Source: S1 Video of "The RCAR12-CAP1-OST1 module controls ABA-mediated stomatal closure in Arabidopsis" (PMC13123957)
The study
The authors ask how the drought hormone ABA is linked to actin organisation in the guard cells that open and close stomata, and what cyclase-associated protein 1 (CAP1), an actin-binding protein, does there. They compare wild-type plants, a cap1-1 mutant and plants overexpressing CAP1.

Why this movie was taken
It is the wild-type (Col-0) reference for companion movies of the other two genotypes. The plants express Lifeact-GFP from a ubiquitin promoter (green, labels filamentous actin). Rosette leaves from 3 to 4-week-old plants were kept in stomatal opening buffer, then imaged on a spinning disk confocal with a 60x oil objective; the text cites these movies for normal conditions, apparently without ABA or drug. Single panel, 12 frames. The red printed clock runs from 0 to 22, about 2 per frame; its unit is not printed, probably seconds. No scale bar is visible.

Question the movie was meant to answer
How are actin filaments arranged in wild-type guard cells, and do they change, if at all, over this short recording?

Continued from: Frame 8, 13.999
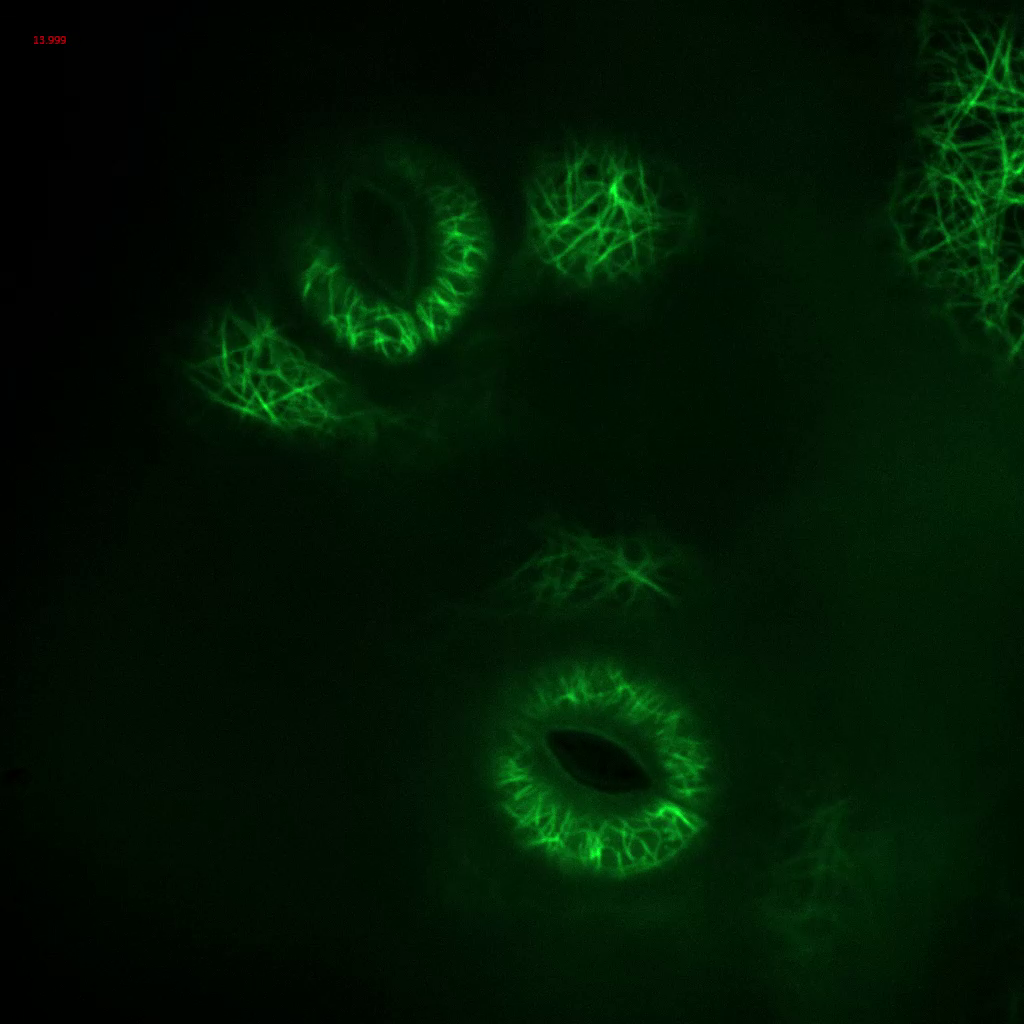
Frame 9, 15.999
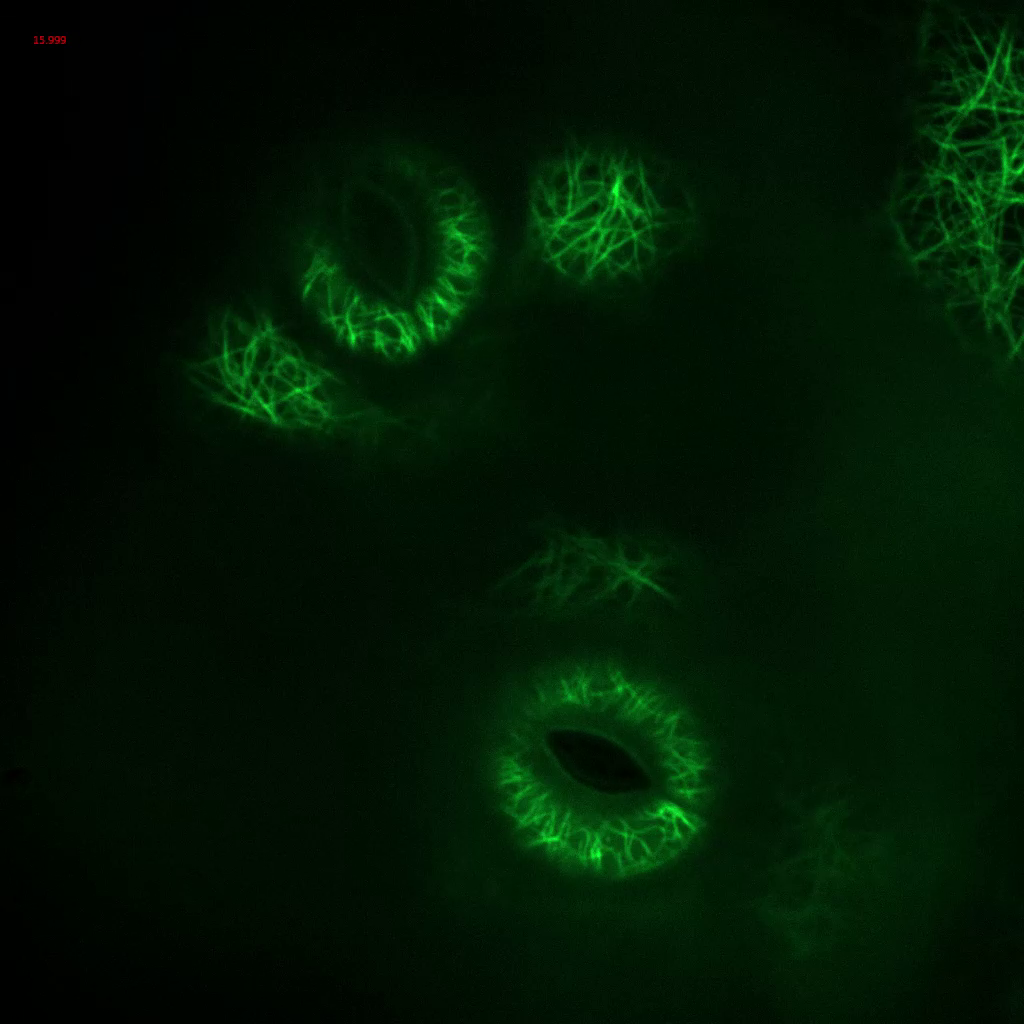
The guard cells keep their radial array and both pores unchanged while the pavement cell beside the upper stoma redraws its mesh again. Its large gaps did not last: curved strands now cross them and close into a small ring, and the long straight strand at its far side looks shorter and more bent. The opening seen last interval was therefore a passing state, not the start of lasting bundling. Bending strands suggest filaments buckling under myosin pull or growing against an obstacle, though a ring could also form around an organelle. The basal bundle stays but is less even.

In the upper stoma, the fork and arches persist, but the facing cell's node loses its separate arms and becomes part of an oblique strand that runs to a neighbouring junction. So even this long-lived hub is being remodelled, though its centre stays put. In the lower stoma, the bright short piece remains, while the loops beside it open into wavy arcs, again without pore movement. The rounded patch keeps its bright junction, and the pavement star its centre and straight arm, so hubs and thick bundles still outlast the fine strands.

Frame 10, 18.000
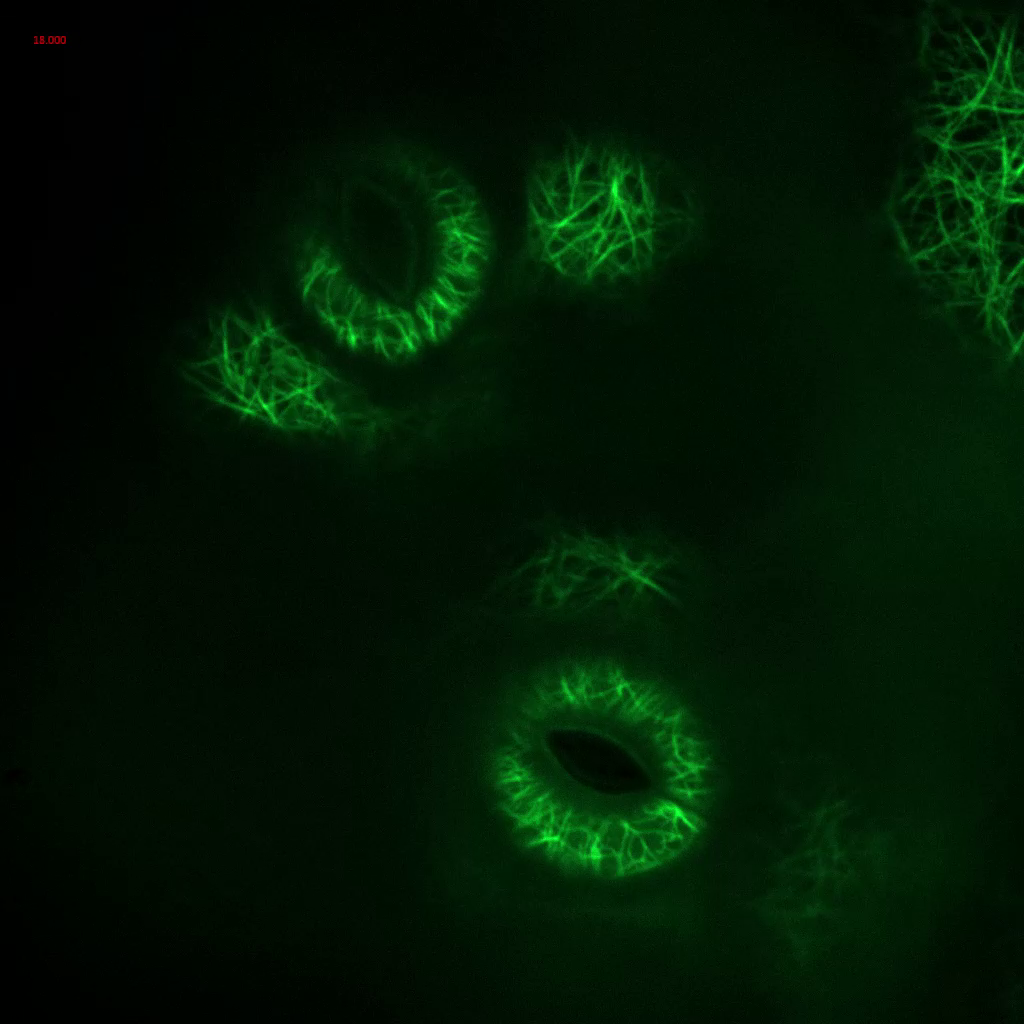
The guard cells keep their radial array and open pores, and much of this interval's apparent gain in filaments is probably not new assembly. Both guard cells of the lower stoma, the pavement star and the rounded patch's margin all become slightly clearer together, which fits a small focus change better than simultaneous polymerisation in separate cells.

Local rearrangement still shows through. In the lower stoma, the wavy arcs beside the bright short piece now join into a branched network with closed gaps, again without pore movement. Loops have formed and opened here repeatedly, so this part of the guard cell probably remodels by filaments bending, meeting and separating, though links entering focus could contribute.

In the pavement cell beside the upper stoma, the small ring becomes less distinct among crossing strands, so it is unclear whether it persists beneath them. The pavement star keeps its hub and straight arm while the mesh beside it is redrawn. The upper stoma's arches persist, and its former node survives only as a bright spot within an oblique strand.

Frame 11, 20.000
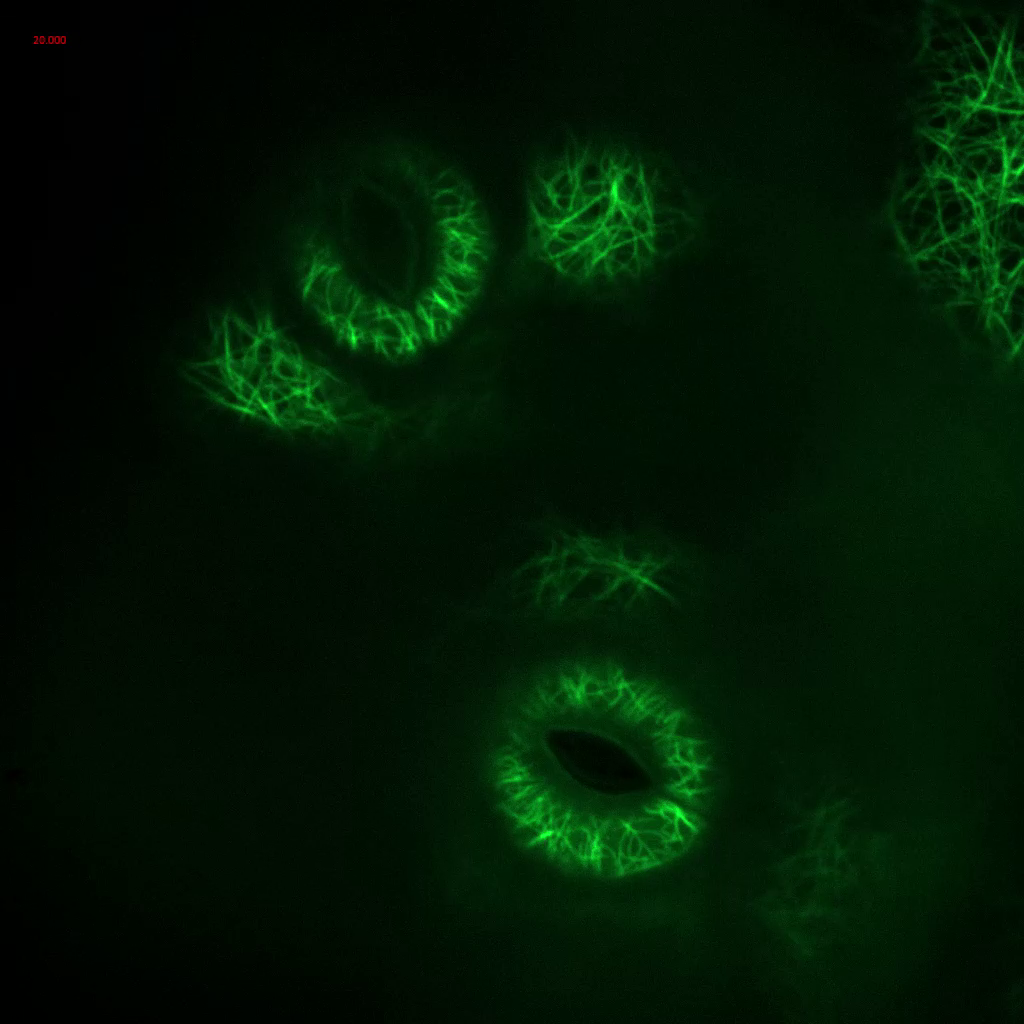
The guard cells keep their radial array and both pores hold their shape, so this turnover still looks like steady-state maintenance, not part of an opening or closing movement. In the lower stoma, the branched network beside the bright short piece is redrawn as a fan of strands spreading from one point on the pore side toward the outer wall, with a narrower gap between them and a strand now clearer along that wall. Sliding, severing or links entering focus could each do this. The upper stoma's fork and arches persist, and a short oblique bundle remains where its node was.

The pavement cell beside the upper stoma changes more. Its tangled strands resolve into a small closed ring with open gaps around it, where the crossing strands had been. A ring in the same place as at 16 has either persisted or re-formed, which makes filaments curling around an organelle more plausible, though no organelle is labelled. The rounded patch keeps its bright junction and main bundles while fine strands outline rounder gaps, and the star keeps its straight arm although its hub is less crowded.

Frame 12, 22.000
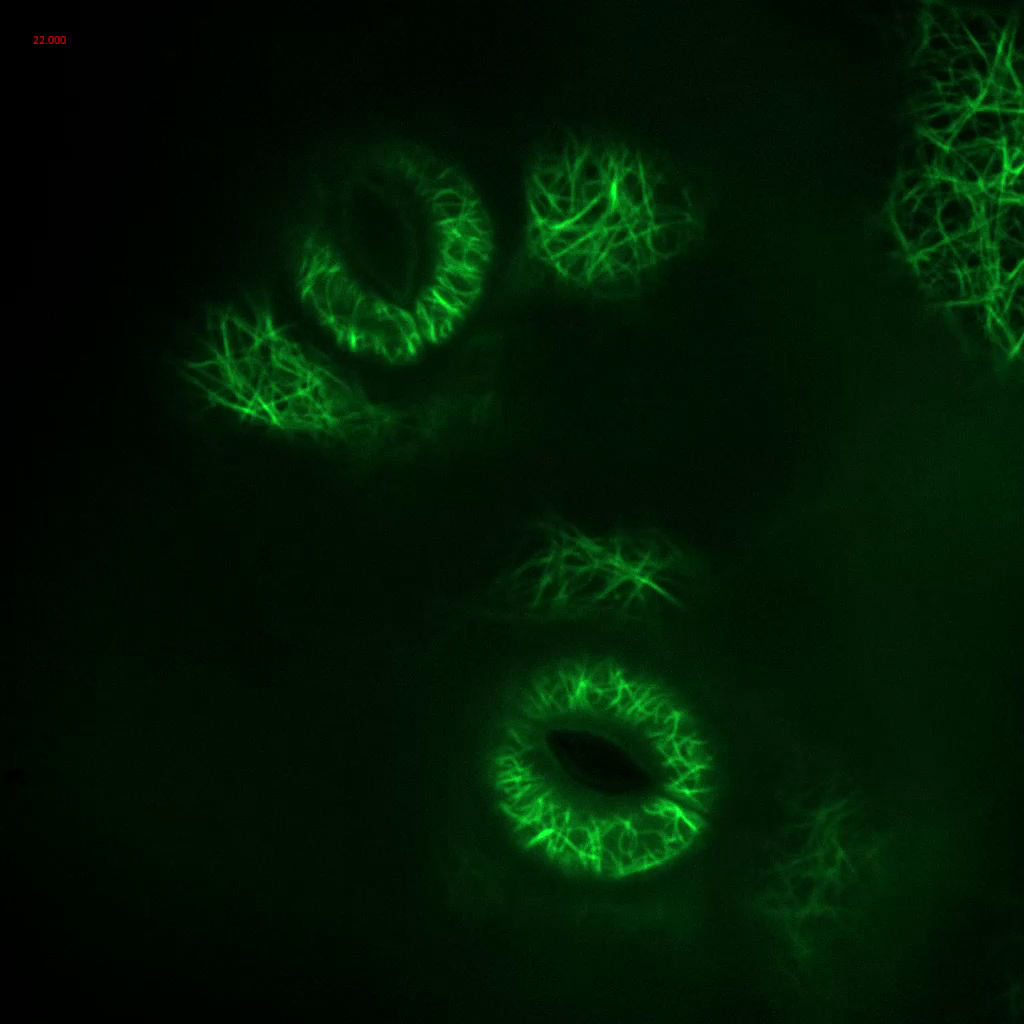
The guard cells end the recording with the same radial array and unchanged pores, and most of this interval's apparent gain in actin is probably a focus change. Strands become clearer together around the pavement star, beyond the rounded patch's margin, in the faint patch beyond the lower stoma and along that stoma's outer edge; separate cells are unlikely to polymerise actin in step.

Real rearrangement probably continues beneath this. In the lower stoma, the branched fan gives way to a rounder loop, repeating the earlier loop-and-arc cycle, and the bright short piece beside it opens out into longer, separate cross-cell strands. In the pavement cell beside the upper stoma, crossing strands again obscure the small ring, which weakens the idea of a lasting cage around an organelle. The star's hub and straight arm persist.

Over 22 clock units, wild-type guard cells thus keep their mean order while fine filaments change. Comparison with cap1-1 and the overexpressor is needed to test CAP1's share.

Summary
Guard cells open the pore by taking up ions and water and bowing apart; ABA makes them lose ions and close. Their cortical actin probably supports this through membrane traffic and channel regulation. Here, Lifeact-GFP shows short filaments and bundles running mostly across each guard cell from clock 0, and this radial order lasts to 22 while both pores keep their shape. Within it, finer parts change. A thick curved bundle in the lower stoma splits by 2; one of its strands moves sideways and merges with a neighbour by 10. A bright lengthwise strand in the same stoma breaks up by 6, and loops and arcs form and reopen from 2 to 22. The upper stoma's left guard cell loses a strand at 4, then a brief star at 8 becomes a fork by 10. Pavement cells carry a mesh without radial order that also remodels around longer-lived bundles and hubs. Severing, growth, bundling and myosin-driven sliding could all contribute. All cells dim together from 0 to 16 and partly recover by 22, which fits focus drift better than actin loss and regrowth.

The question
The movie answers partly. The arrangement is clear: wild-type guard cells hold a mainly radial array with oblique links, best seen in the lower stoma at 0, 6 and 22. The overall order does not visibly change, but individual strands do, as shown by the thick curved bundle from 0 to 10, the left guard cell of the upper stoma at 4 to 10, and the lower stoma's loops at 12, 16 and 22. Fine-pattern correlation in guard cells falls to about 0.8 to 0.9 after one 2-unit interval and 0.5 to 0.7 after 16. In the companion movies, at the same spacing, it stays at 0.93 to 0.95 over 16 units in cap1-1 but falls to 0.2 to 0.4 in the overexpressor, as if CAP1 promotes turnover; one movie per genotype, with different focus stability, cannot establish this. Filament rates and mechanisms remain unresolved, because frames are widely spaced, focus drifts and the clock unit is unprinted.

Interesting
1. The pavement cell beside the lower stoma keeps a star-like hub and straight arm from 0 to 22 while its finer arms change. It could be a crosslinked or membrane-anchored organising site. Persistence is fairly certain, function is not. Faster imaging with membrane-contact or nucleator markers could test this.

2. Loops and arcs recur in one part of the lower stoma's guard cell. Filaments may buckle under myosin pull, or grow around organelles such as chloroplasts. Recurrence is moderately certain, since focus shifts could mimic some of it. Imaging chloroplast autofluorescence in z-stacks, and myosin mutants, could separate these.

3. Radial order does not require longer-lived filaments. The fine pattern of the lower stoma's guard cells is lost about as fast as that of the pavement cells beside either stoma, while the upper stoma's guard cells keep theirs somewhat longer. Guard cells may therefore maintain order by selection: earlier work found that open stomata bundle radial filaments and sever lengthwise ones (PMC6600335), and the one bright lengthwise strand that breaks up here fits that. The similar pace is moderately certain, since focus drift affects cells unequally. Tracking single filaments by orientation in both cell types would test this.

